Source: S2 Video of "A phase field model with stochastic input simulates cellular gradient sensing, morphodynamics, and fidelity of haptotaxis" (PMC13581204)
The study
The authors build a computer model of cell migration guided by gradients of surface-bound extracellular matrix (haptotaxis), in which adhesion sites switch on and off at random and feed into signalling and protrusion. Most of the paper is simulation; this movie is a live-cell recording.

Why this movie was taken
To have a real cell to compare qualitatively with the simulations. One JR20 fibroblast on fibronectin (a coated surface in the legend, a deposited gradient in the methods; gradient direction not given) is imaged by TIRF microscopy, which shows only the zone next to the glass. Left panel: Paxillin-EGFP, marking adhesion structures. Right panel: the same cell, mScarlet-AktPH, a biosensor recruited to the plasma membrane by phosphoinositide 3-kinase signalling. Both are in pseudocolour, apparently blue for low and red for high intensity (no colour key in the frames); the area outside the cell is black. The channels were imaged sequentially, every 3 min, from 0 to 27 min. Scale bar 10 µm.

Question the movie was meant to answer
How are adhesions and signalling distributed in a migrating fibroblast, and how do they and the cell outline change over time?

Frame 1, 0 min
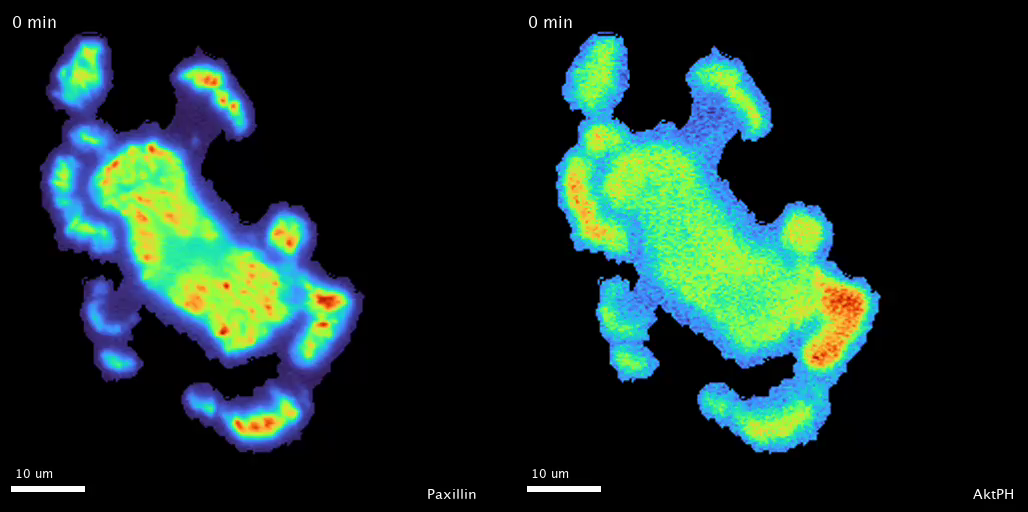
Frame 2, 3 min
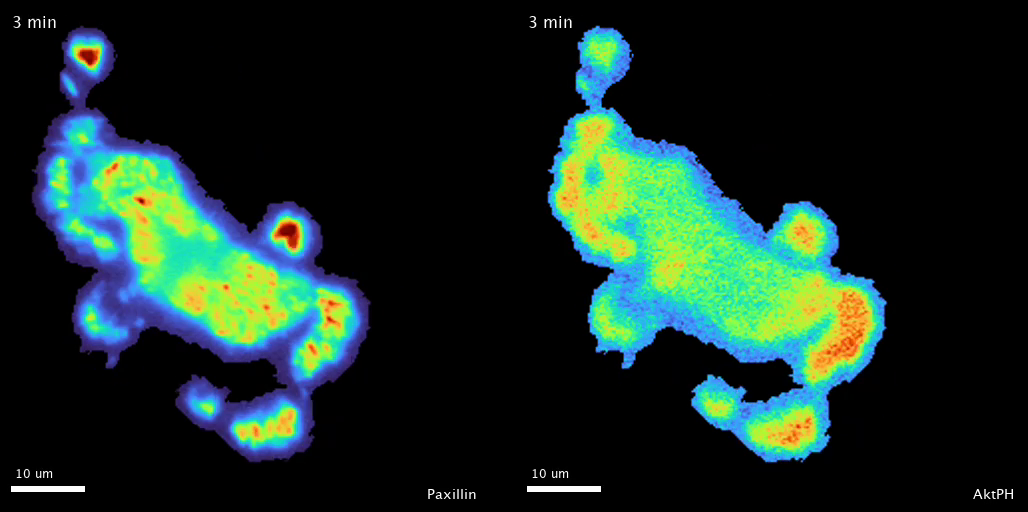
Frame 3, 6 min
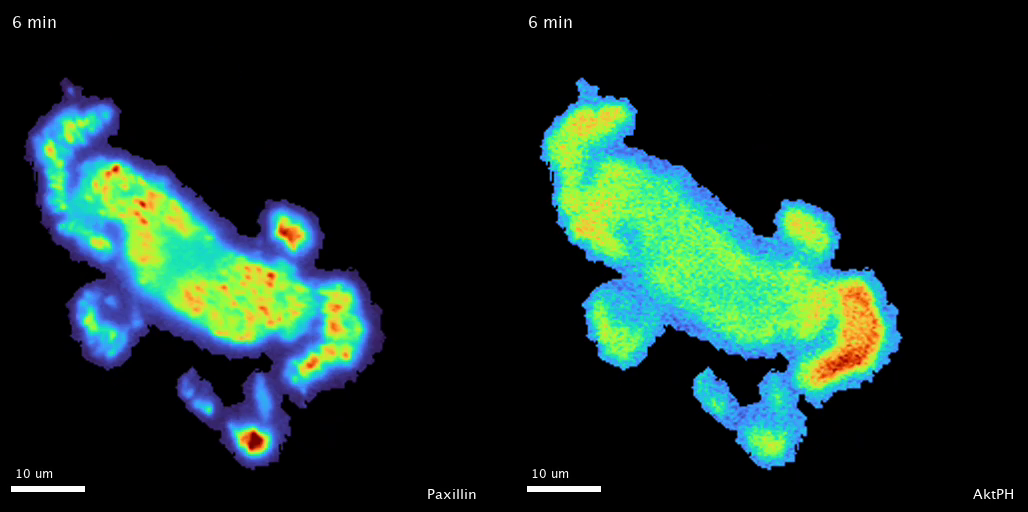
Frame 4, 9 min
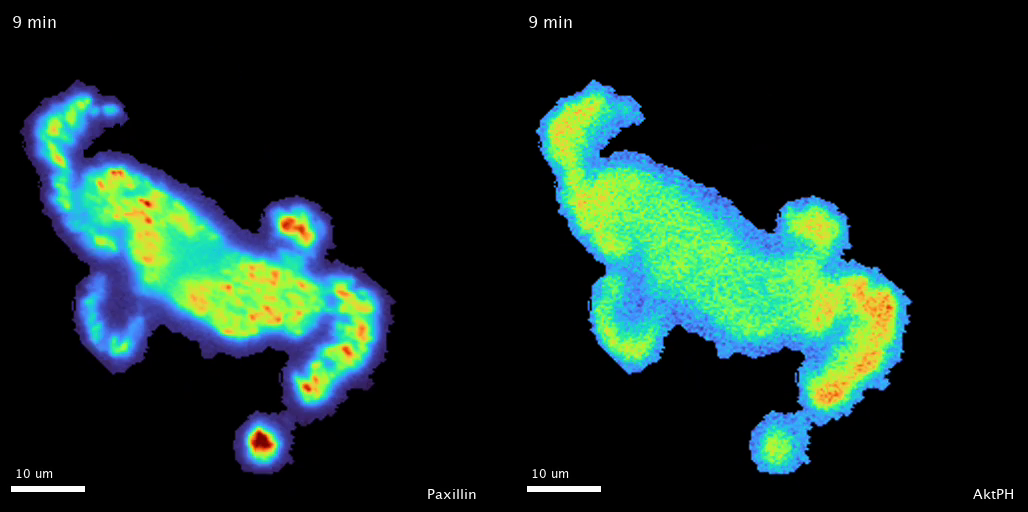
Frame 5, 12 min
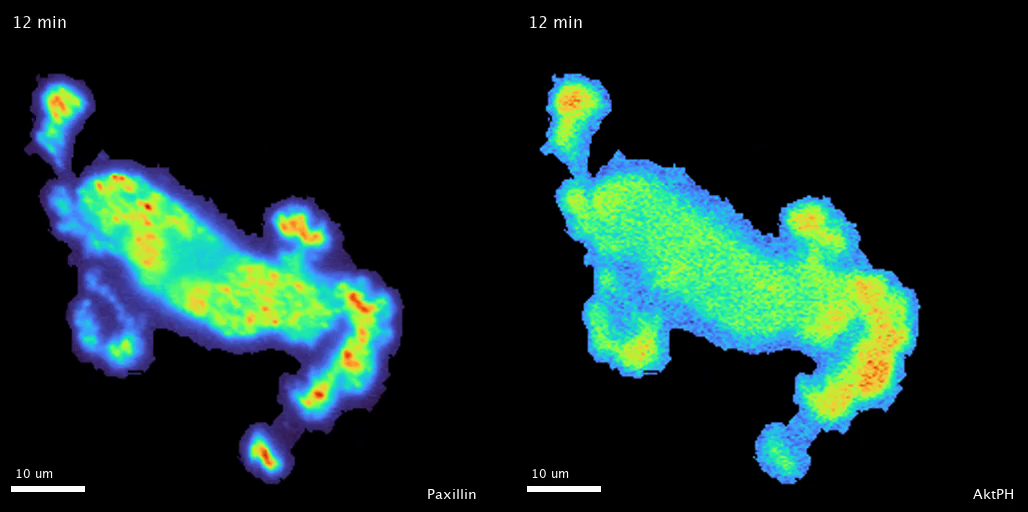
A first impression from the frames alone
Doomed contacts condense at their far side or shift away from the body before they vanish. Seen: the lowest pad's paxillin core does not move toward the body. It ends a few µm farther out between 0 and 12 min, then the pad is gone at 15 min. The farthest upper pad condenses toward its outer end at 3 min, and the club's head edges outward at 12-15 min. The small side pad drifts in a different direction from the lowest pad, so stage drift does not explain this. Inference: simple pull-in by actomyosin should move a contact inward. Outward condensation suggests that inner adhesions are lost first while distal ones hold, or that a nearly separate fragment still spreads by itself.

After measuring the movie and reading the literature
One doomed cell pad shifts outward before vanishing
In one crawling fibroblast, the attachment core of a pad on a thin arm ended about 4 µm farther from the cell body in the last frame before the pad was gone, but only one of four vanishing events shows this over several frames, and a surviving pad also shifts outward.

The evidence is one cell with four vanishing events, and no force, actin or myosin channel, so cause is untested. The paper's Fig 2 could not be opened.

The observation holds for one pad over several frames. After correction for stage jitter with body puncta, the lowest pad's paxillin core moves 4.0 µm outward between 0 and 12 min, away from a fixed body reference in 4 of 4 intervals. It is gone at 15 min. The top pad shifts 2.0-2.4 µm outward in its only interval. The club shifts only about 1 µm outward; the bright part of that arm then lies 9-10 µm nearer the body at 18 min, before loss at 24 min, which goes against the title. The fourth pad was seen once, at 0 min.

How does the lowest pad move? Its inner limit, outer limit and cell edge all advance, by 4.2, 3.2 and 3.4 µm, while its area and summed signals fall. From 3 to 6 min loss exceeds gain far beyond what rigid sliding predicts. From 0 to 3 and 6 to 9 min gain exceeds loss. From 9 to 12 min the remaining core shifts nearly as a unit by about 1.35 µm; two well-matched puncta move 7 and 10 px while 54 body puncta stay still. My first argument against sliding failed its positive control: a simulated slide leaves the shared pixels just as still. Inner loss, outward renewal and true outward movement therefore all remain possible, in different intervals.

The reader's two inferences fare differently. Inner loss first has support, but "distal ones hold" is incomplete for the lowest pad because its outer side advances. Self-spreading of a separate fragment is unlikely, as the pad shrinks; whether it is separate is unknown, since only the faintest level bridges it to the body. Absence of inward pull cannot be concluded: each release falls between 3-min frames.

The behaviour is not shown to be specific to doomed pads. The side pad, which survives, also clips at 3 min and also shifts outward.

The passages read in the source and its preprint do not describe detaching arms, and S1, the one other movie opened, is a simulation. Outward advance by new adhesions is known in spreading cells; the opened papers on disappearing adhesions describe movement toward the body. What is left is a small new case: outward shift lasting until the last frame before loss, in one well-tracked pad.

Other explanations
1) Inner adhesions lost first while distal ones merely hold (reader). For: excess loss over a rigid slide at 3-6 min, in the top pad and in the club. Against as a whole account of the lowest pad: outer edge and outer core advance 3.2-3.4 µm, gain exceeds loss at 0-3 and 6-9 min, and the core shifts as a unit at 9-12 min. It remains possible for the top pad. About 15%.
2) True outward sliding or carrying of existing adhesions. For: 9-12 min, correlation 0.692 to 0.917 and two well-matched puncta at 7 and 10 px while the body is still. Against: asymmetric loss at 3-6 min, near-stationary puncta at 6-9 min. About 15%.
3) A nearly separate fragment spreads by itself (reader). For: the pad joins the body only through the faintest displayed level; at intensity >25 it is separate in all five frames. Against: area, paxillin and AktPH fall. The neck may be out of the TIRF zone, so separation is not established. About 7%.
4) Drift, masking or colour scaling. Drift excluded by body puncta; body mean intensity declines only from 123 to 108. Clipping and masking limit intensity claims. About 3%.
5) Inward pull before release. Not seen in the lowest or top pad, but release is unsampled; the club at 15-18 min fits a fast inward recoil, or loss of the head with the stalk left behind.

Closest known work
Nearest: PMC2535565 (opened by passages): edge extension through new adhesions in an advancing lamellipodium; most leading-edge adhesions are stationary. Same: outward displacement by adhesion renewal. Differs: spreading cells, not arms about to be lost.
PMC6686007 (opened by passages): paxillin dynamics polarised within adhesions at protruding and retracting edges; no outward shift of a whole pad.
PMC12642665 (opened by passages): adhesions at retracting edges tugged proximally and backsliding; opposite direction.
PMC11217342 (opened by passages): centripetal sliding, then disappearance within about 10 min, after optogenetic KANK1 activation; opposite direction. Its reference list names Rid et al. 2005 on trailing adhesions in fibroblastic cells, not opened; a lead.
PMC4167701 (opened by passages): lamellipodial cycles and adhesion maturation.
PMC13060809 (preprint of the source, opened by passages).
Left as new: one pad whose outward adhesion shift continues up to the last frame before it is lost.

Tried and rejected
Stage drift (rejected). Condensation as a sign of doom (rejected: the surviving pad clips too). My first argument against sliding, that kept pixels barely shift, was withdrawn after a simulated slide gave the same value. Redistribution of a constant paxillin pool (not supported, sum falls 61%, though clipping understates peaks). Punctum matches that hit the search limit, mostly at 3-6 min, not used. The fixed-box decomposition of the lowest pad at 6-12 min included the neighbouring lamella and was replaced by an isolated-pad version. The first extraction cut the top pad under a text mask and was redone. An earlier statement that the pad is visibly bridged was weakened: the bridge exists only at the faintest level.

